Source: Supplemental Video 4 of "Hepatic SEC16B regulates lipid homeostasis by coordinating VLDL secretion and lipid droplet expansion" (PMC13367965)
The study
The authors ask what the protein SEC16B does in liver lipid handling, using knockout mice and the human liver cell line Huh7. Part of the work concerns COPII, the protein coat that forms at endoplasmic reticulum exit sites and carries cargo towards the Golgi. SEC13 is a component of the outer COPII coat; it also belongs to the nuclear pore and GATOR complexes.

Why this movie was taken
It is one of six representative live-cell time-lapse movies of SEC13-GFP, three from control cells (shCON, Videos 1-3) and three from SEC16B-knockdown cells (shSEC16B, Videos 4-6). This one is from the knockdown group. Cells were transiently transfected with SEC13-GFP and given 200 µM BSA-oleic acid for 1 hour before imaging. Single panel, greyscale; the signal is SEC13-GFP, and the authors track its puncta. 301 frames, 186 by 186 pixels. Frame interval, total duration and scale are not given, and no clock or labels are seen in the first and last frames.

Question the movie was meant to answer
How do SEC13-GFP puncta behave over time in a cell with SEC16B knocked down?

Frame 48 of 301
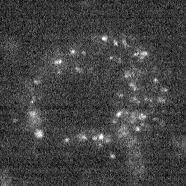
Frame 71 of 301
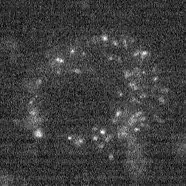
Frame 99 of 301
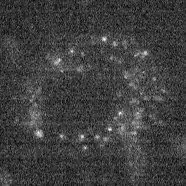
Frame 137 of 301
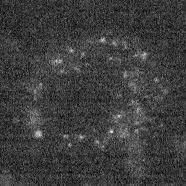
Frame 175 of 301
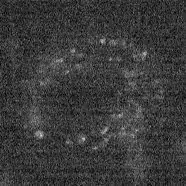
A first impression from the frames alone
Two separate exit-site puncta move in opposite directions and turn back in the same short window. The notes treat these excursions as independent, but side by side they look linked. From about frame 71 to 95 the traveller runs away from the flank while the main cluster punctum shifts toward it by about two of its own widths. Both stay displaced to frame 138. Between 138 and 146 both reverse: the traveller jumps back toward the flank and the main punctum moves away from it. The main punctum is near its original place by 181. Opposed motion rules out stage drift and rigid movement of the cell. One microtubule or ER network under changing tension could couple them, for example sliding in opposite directions or tubule retraction on one side and extension on the other. Coincidence is possible with a single pair and one cycle, and the main punctum overlaps its partner around 146, so its identity after that is less certain.

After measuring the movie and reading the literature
Two spots moved oppositely; no link shown
Two fluorescent spots beside one liver-cell nucleus do wander in opposite directions and partly come back, but they start, and turn, about 14 frames apart, and their tracks give no evidence of a link beyond chance, although a single pair and one cycle cannot rule a link out.

The test that the claim most needs, an ER and a microtubule channel with many such pairs, cannot be run here. The tests that could be run gave no support: in one pair, over one cycle, the two movements are not correlated beyond chance.

The movements themselves are real. One isolated SEC13-GFP spot waits at (110,156), runs left beneath the cluster to (74,146) by frame 120, reaches (70,145) at 138-141 and returns in steps, stopping well short of its start. The main cluster spot moves the other way, toward the crowded flank, by 13-16 pixels. A bright neighbour stays within 2.3 pixels, so the stage did not move.

The stated timing is not right. The main spot leaves at about 62, the traveller at 76. They are half-way out at 80 and 94, and farthest at 123 and 138. In the traveller's fastest stretch, 90-103, the main spot is still; as the main spot drifts back after 123, the traveller goes in and then out again. Velocities are uncorrelated up to frame 145 (r=-0.16, p=0.67). They become more negative to 172 (-0.39 to -0.52), still not significant. Letting the main spot lead by 17-19 frames deepens this to -0.61 to -0.73, but chance does as well in 10-27% of phase-randomised tracks, and seven of 36 pairs score more extreme. These tests catch injected coupling at about 0.2-0.3 of the traveller's amplitude and miss weaker coupling.

The shared reversal at 138-146 is blurred by a merger. The partner joins the main spot by 146; the blob redivides at 160-161, one half returning to the displaced position by 164. 'Main' at 181 cannot be identified. In 138-149 the traveller, the partner and two others move rightward together: a hint of local co-movement, found afterwards and uncorrected.

Large opposed moves occur in 10 of 243 nearby pairs, against 9.0 after time-shifting. Videos 5 and 6 show 1 of 270 and 0 of 233, too few to say much; the controls give 5, 1 and 2 pairs.

The simplest account is independent runs, pauses and reversals. COPII puncta travelling about 5 um at about 0.5 um/s with the ER along microtubules are known (PMC7390636). The traveller's 2 pixels per frame is similar if the supplement's 1 frame/s and 0.258 um/pixel apply. The carrier is inferred, and the paper notes that SEC13 only partly colocalises with other COPII proteins, so even exit-site identity is untested. The paper plots speed and displacement (Supplemental Figure 6), not pairs. Nothing new is established.

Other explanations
1. Simultaneous opposed coupling through one ER/microtubule strand (about 5%): for, opposed net moves in 76-90 and 138-149; against, near-zero zero-lag correlation in 64-145 and main still (+0.1 px) during the traveller's fastest run.
2. Delayed opposed coupling, main leading by 14-18 frames (about 8%): for, similar offsets at onset, half-way and farthest point, r -0.61 to -0.73 at that lag; against, p=0.10-0.27 corrected for lag choice, seven of 36 pairs score more extreme, including several with near-stationary puncta. Only one cycle.
3. Merger or identity exchange accounts for part of main's return after 143: seen joining and redividing; compatible with any of the others. It does not explain the slow return from 123 to 143.
4. Local same-direction motion (about 9%): at 138-149 traveller +19, partner +10, left +4.5, p80 +4 px in x, main -4.4, the other four within 1 px. Partner-p80 r=0.63 (p=0.02), traveller-p80 0.38 (p<0.01) at 4-frame steps but 0.14 (p=0.17) at 8; uncorrected over 36 pairs.
5. Drift or duplicated frames: excluded. Bleaching dims spots but does not displace them; a focus change was not measured separately.

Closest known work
PMC7390636 (opened by search terms): Sec16s and Sec31A puncta in COS-7 move over 2 um, on average about 5 um, maximum about 0.5 um/s, staying on the ER, along microtubules, about three quarters toward the Golgi. Same: long runs by single COPII puncta at this speed. Differs: ER and microtubules imaged, other cells and markers; no pair correlation in the passages read. What is left as new: only the pairing, which is not supported here.
PMC10662051 (opened by search terms): vesicles with dynein and kinesin run, pause and reverse without regulators, in vitro.
PMC7322076 (opened by search terms): plant exit sites captured and released by Golgi stacks.
PMC13367965 (source, opened by search terms): speeds and displacements only.
Gupta 2008 (kinesin-1, bidirectional exit-site motility) and Stephens 2003 (fusion and fission): titles only, in the reference list of PMC7390636.

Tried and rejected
A check tracks discarded: seeds were wrong in y. The automatic tracker lost the traveller at its 141-142 jump; it was retracked through waypoints set from per-frame peaks. Calling one redivided spot 'main' after 146 rejected as undecidable. Lagged anticorrelation tested with a lag-corrected null and not significant. Pair counts are not independent (puncta shared between pairs), and whether this very pair is among the ten was not checked. Controls have too few pairs. Scale and rate come from the supplement and may not hold if the file was resized or re-timed.

